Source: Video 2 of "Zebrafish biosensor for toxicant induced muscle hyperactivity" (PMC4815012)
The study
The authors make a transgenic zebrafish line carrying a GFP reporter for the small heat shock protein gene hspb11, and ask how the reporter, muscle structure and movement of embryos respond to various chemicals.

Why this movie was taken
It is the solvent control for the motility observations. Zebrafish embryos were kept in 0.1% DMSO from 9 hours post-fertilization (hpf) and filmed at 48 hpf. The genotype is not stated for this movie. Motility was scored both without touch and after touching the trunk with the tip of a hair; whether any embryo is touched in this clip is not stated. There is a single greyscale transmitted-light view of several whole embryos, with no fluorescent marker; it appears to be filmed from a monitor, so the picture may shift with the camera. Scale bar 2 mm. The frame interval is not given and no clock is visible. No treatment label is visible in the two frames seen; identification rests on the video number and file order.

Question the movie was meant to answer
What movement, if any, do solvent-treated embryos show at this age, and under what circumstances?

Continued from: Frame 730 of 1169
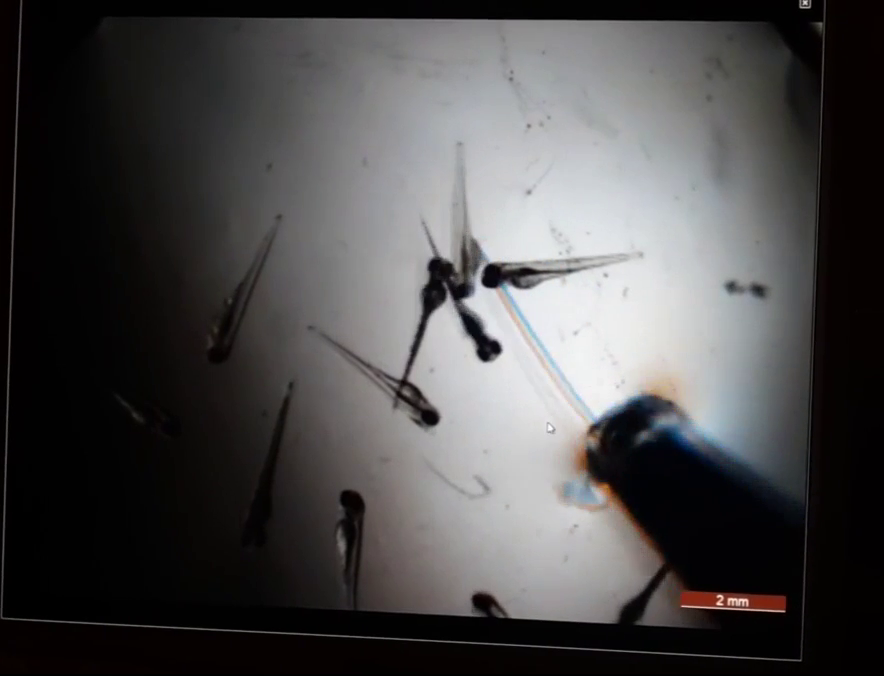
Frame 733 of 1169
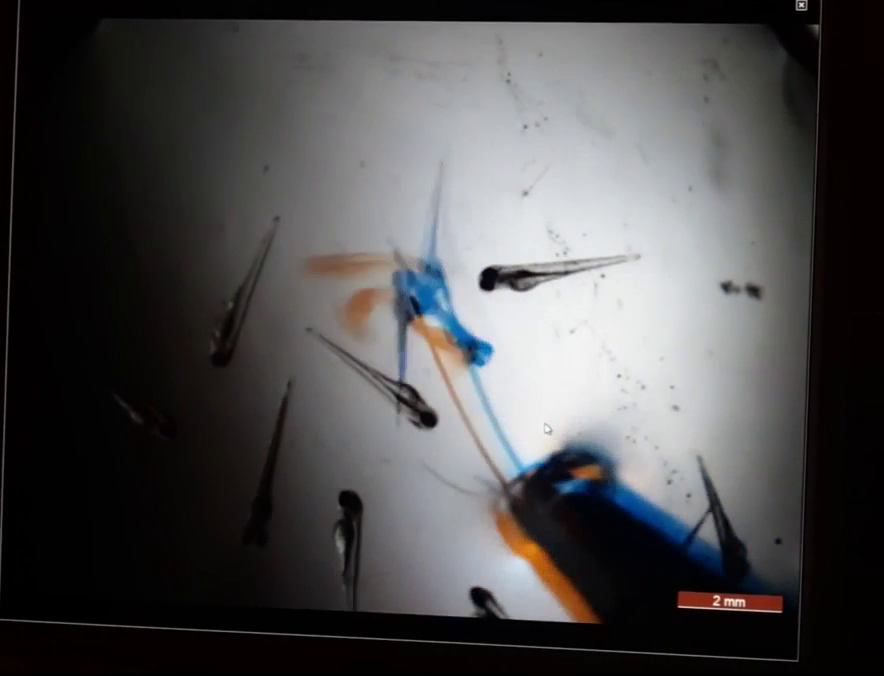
At least one embryo in the central cluster now makes a fast escape, and probably two do. With the hair at the uppermost embryo's yolk region, that embryo stays head-down and straight while the angled embryo's lower neighbour begins to pivot. The cluster then breaks up as the hair sweeps through it: colour records made at slightly different moments catch bodies both in their old places and newly outside the group, one straight and one strongly curved.

The bend and the travel of about 2 mm, farther than the hair moves between the same records, favour active contraction over a push. Touch neurons in trunk or head skin probably triggered one-sided fast-muscle contraction, though crowding hides who left. The other cluster body shifting beside the hair may simply be pushed.

The horizontal embryo, a few tenths of a millimetre away, stays still after the hair leaves its head, so stirred water was not a sufficient trigger there. The outlying embryos also rest, and those beside the shaft were probably just uncovered.

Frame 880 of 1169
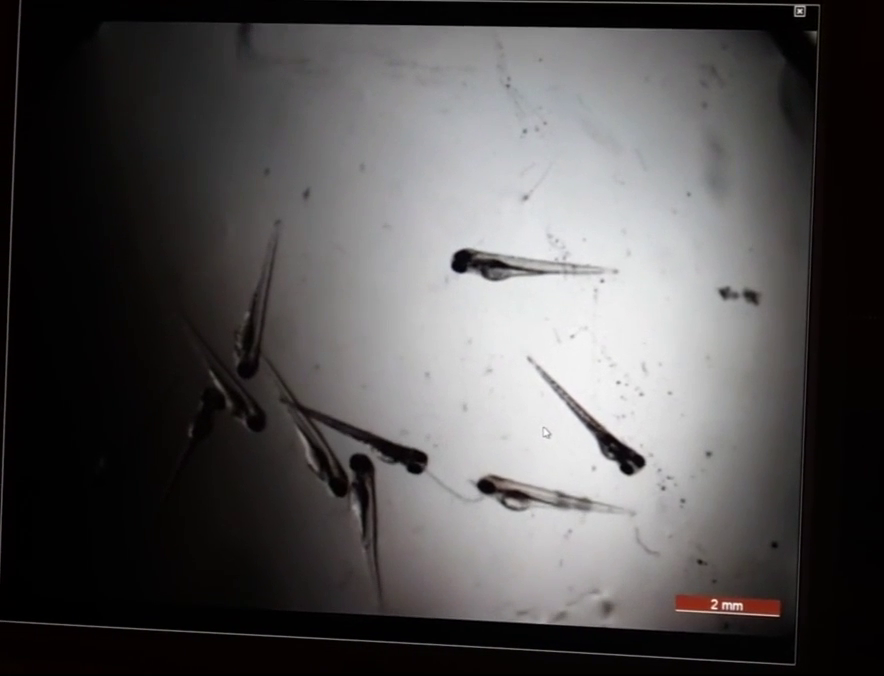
The central cluster empties at once, and its embryos' swims are brief: within a few frames one is near the dim margin and two others can be followed as they shoot away from the hair. One of these runs about 3 mm toward the probe side, then coasts with its tail still curved and flicking before lying straight. The other stops beside the lower embryos, pivots slowly and comes to rest dorsal-side up. Fast muscle probably drove the first dash, with weaker tail beats as the bout ended.

As the probe returns over the lower embryos, one rolls from dorsal-side up onto its side and turns slightly, so a push, stirred water or a weak contraction could explain it. After a quiet spell the hair comes in beside the embryo at the margin, which is gone in the next view. The hair then reaches the tail of the neighbouring head-up embryo, and this one launches, bends alternately to both sides and crosses the whole field to the opposite margin. Rohon-Beard cells in its tail skin probably triggered it.

The horizontal embryo pivots while straight just as that swimmer passes its head, so a bump or wake probably turned it. The outlying group only drifts together slowly, and with the probe away all lie still.

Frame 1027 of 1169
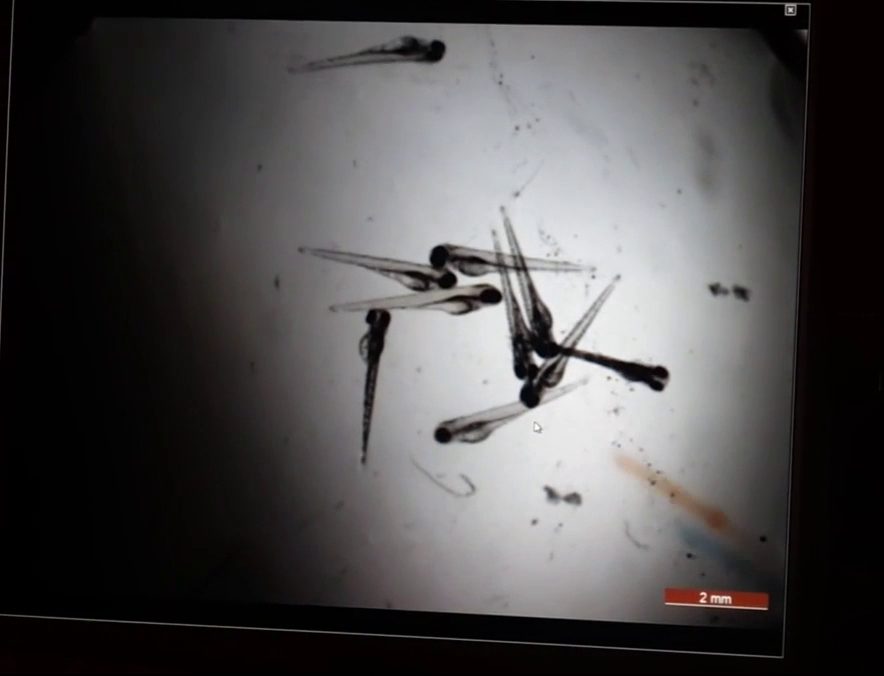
Most embryos of the quiet group are moved by the hair rather than by their own muscle, so their long stillness is only partly tested here. The head-up embryo at the near end is the likely exception: as the hair crosses it, it leaves its place, takes an S-shaped bend and stops 2-3 mm away beside the shaft, its tail curved before it straightens. Touch neurons in its skin probably started a short swim, although the probe was close enough to help it along.

Its two neighbours stay against the hair as it sweeps, drape around it, and are left where it stops, about 2-3 mm away. The hair later gathers the remaining three: two fold over it and ride with it to the horizontal embryo, while a third trails behind with its tail curved and fringed, so a weak contraction is possible in that one. An embryo at the lower margin is likewise picked up and carried, nearly straight, into the central group, where it lies dorsal-side up. The lower side-lying embryo swings as the hair and its passenger reach it, so this too was probably a push.

None of the carried embryos darts away on contact. Their touch threshold may have been raised after much handling, or the hair may have slid under them without pressing the skin strongly. The upper horizontal embryo stays straight throughout, so jostling and stirred water rarely recruit the circuit.

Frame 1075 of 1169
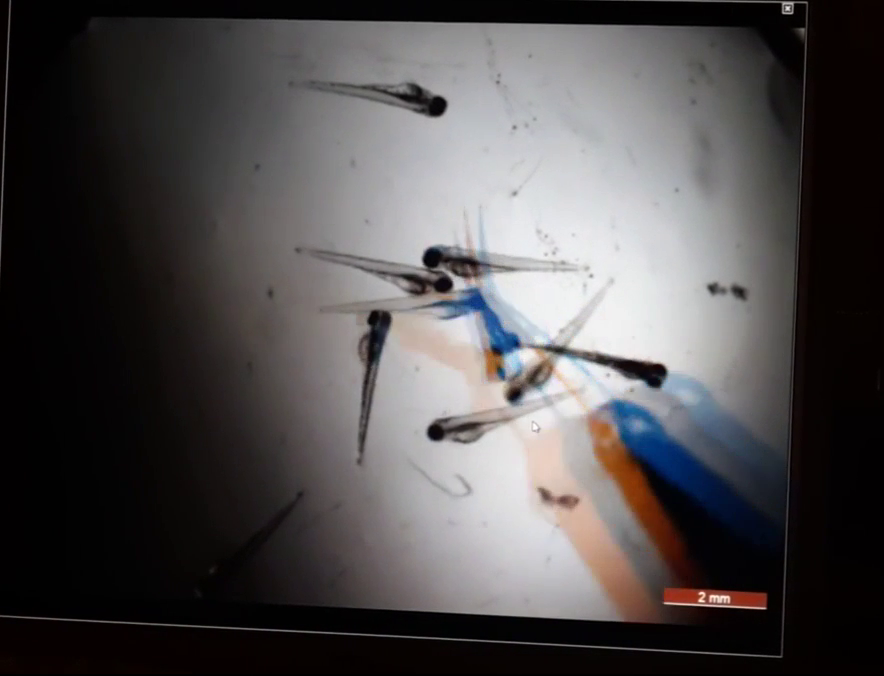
At least one of the paired head-down embryos is probably starting to respond as the hair sweeps into them, but a completed escape cannot yet be confirmed. Both lie straight and still while the probe works elsewhere. They then lose their solid outlines abruptly, with separate images of tails and bodies recorded at slightly different moments. Skin touch neurons could have triggered fast-muscle contraction, although the hair overlaps them and may be pushing. The angled embryo beside them shifts its head by only a few tenths of a millimetre.

The dorsal-side-up embryo stays straight after the hair crosses its head and front body, as does the lower side-lying one beneath an earlier sweep. Contact was probably missed or below threshold.

A straight embryo slides gradually into view from the dim margin, tail first and several millimetres from the hair, with no bend or sudden step, so it probably drifted in on the moving medium rather than swam. The uppermost embryo turns steadily while straight, probably carried in the same way.

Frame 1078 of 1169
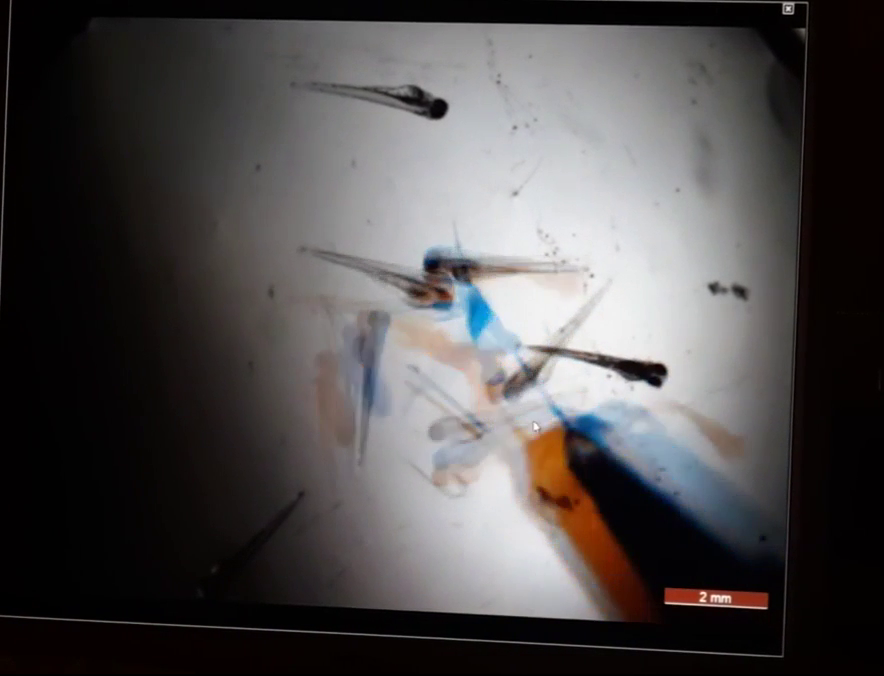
The upper cluster breaks up as the hair sweeps through it, with at least one of the paired head-down embryos probably starting to swim away. Both have lost their outlines where they lay, and a faint curved body appears beyond the shaft, on the far side of the cluster from the hair tip. Skin touch neurons probably triggered fast-muscle contraction there, because a push along the hair's path would not easily throw a body to that side.

Other cluster embryos look carried instead. The head-up embryo shows several parallel, straight images displaced sideways beside the hair tip, and the lowest embryo's straight tail has almost faded from its place; neither shows a bend.

The lower side-lying embryo shifts by about 0.5-1 mm as the hair passes over it, keeping its heading. The thin lines near its head are parallel and match the hair at successive moments, so a push is likelier than a C-bend.

The dorsal-side-up embryo stays straight with the hair nearby, and the uppermost and marginal embryos rest, so movement remains confined to embryos near the probe.

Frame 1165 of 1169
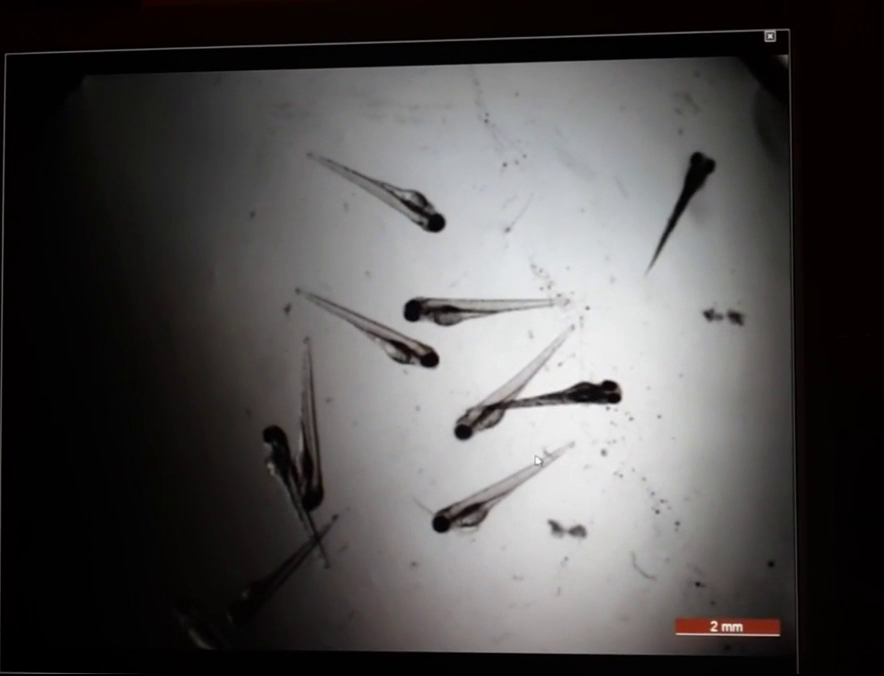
The swimming circuit can also fire without touch: an embryo swims twice with no hair in view. It appears near the upper margin as the cluster empties, its tail fringed by motion, several millimetres from the hair and probably one of the paired head-down embryos after an escape. It comes to rest while the probe works elsewhere. Just after the hair has left, it beats its tail to both sides, advances about 1 mm and lies straight again. Some thirty frames later it starts once more, curves, turns its heading and stops about 1.5-2 mm farther on. Spinal circuits probably drove these bouts spontaneously, though lingering arousal from the handling could contribute, since this same embryo had probably just fled.

The other embryos settle into quiescence. A second body newly lying at the side margin is probably the other of the pair. Two lie crossed beside the marginal embryo, probably carried there, since they moved sideways and straight in the hair's path. The lower side-lying embryo rests straight only about 1 mm away on its old heading, after the hair had ridden over it, which fits a push. The uppermost embryo's slow, straight turn again looks passive.

These controls therefore mostly rest, swim briefly around touch, and occasionally swim untouched.

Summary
By 48 hpf, touch neurons in the skin can drive hindbrain and spinal circuits that make axial muscle bend and beat the trunk. This pathway is known from other work; the movie shows only its output. No clock is visible, so times are frame numbers.

From 1 to 148 the embryos lay straight and untouched, with only smooth, passive-looking drift. Once a hair probe entered (by 295), embryos left their places in brief swims. Between 295 and 442 several darted off in C-bends beside the hair. By 490 a dorsal-side-up embryo fled after the hair lay along its body, and at 616 one of the lower pair swam off in an S-shaped bend, lying straight again by 652. Around 733 the central cluster emptied, and before 880 an embryo reached by the hair crossed the whole field. Much other movement was pushing: the turn at 610, most of the quiet group moved between 880 and 1027, and the shift at 1078 all followed the hair. Many passes produced no response. Escapees again lay straight, so muscle probably relaxed between bouts.

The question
The movie answers this partly. Solvent-treated embryos rest when left alone: no swimming or twitching is seen in 1–148 or in the longer probe-free spells up to 880, whereas the companion movie of azinphosmethyl-treated embryos shows bent, twitching bodies before any touch. They swim in short, fast bouts around hair contact (295–490, 616, 733, 880).

Untouched swimming is rare but does occur. One embryo left just as the probe arrived, over 4 mm away (295–442), one launched more than 5 mm from the hair (490–598), and one swam twice after the hair had gone (1078–1165). Another swam in from outside the field (295–442), where an earlier touch would be unseen. All fell during or soon after handling, so vibration or arousal may have contributed.

Touch is the best-supported trigger, but contact is rarely resolved, identities are lost in crowds, and pushes mimic responses. Response rate, latency and speed cannot be measured. Without an untreated group, the movie cannot show that DMSO has no effect, only that it does not abolish swimming.

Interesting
1. Hair passes often failed to evoke escape: the horizontal embryo stayed put through 652–730, and embryos carried on the hair between 880 and 1027 did not dart away. This could mean weak contact, a high threshold or habituation. I am confident of the failures, but not of the cause. Calibrated touches to single embryos, filmed at high speed from above and the side, with varied intervals, would separate these.

2. Resting embryos usually stayed still while neighbours escaped (490, 733, 880). At 5 days, larvae burst away from suction using their lateral line [PMC3343021]; at 48 hpf this sense or its link to escape circuits may be immature, or the flow was too weak. I am moderately sure of the pattern, less of the reason. Controlled water pulses across ages, with hair-cell ablation once responses appear, would test this.

3. Untouched swims clustered around handling, whereas the opening was quiet, and the embryo that swam twice before 1165 had probably just fled. Touch might leave lasting arousal, vibration might trigger some bouts, or this may be ordinary rare swimming. Only a few bouts were seen, so this is a guess. Tracking isolated embryos before and after touch, against sham-probed siblings, would test it.

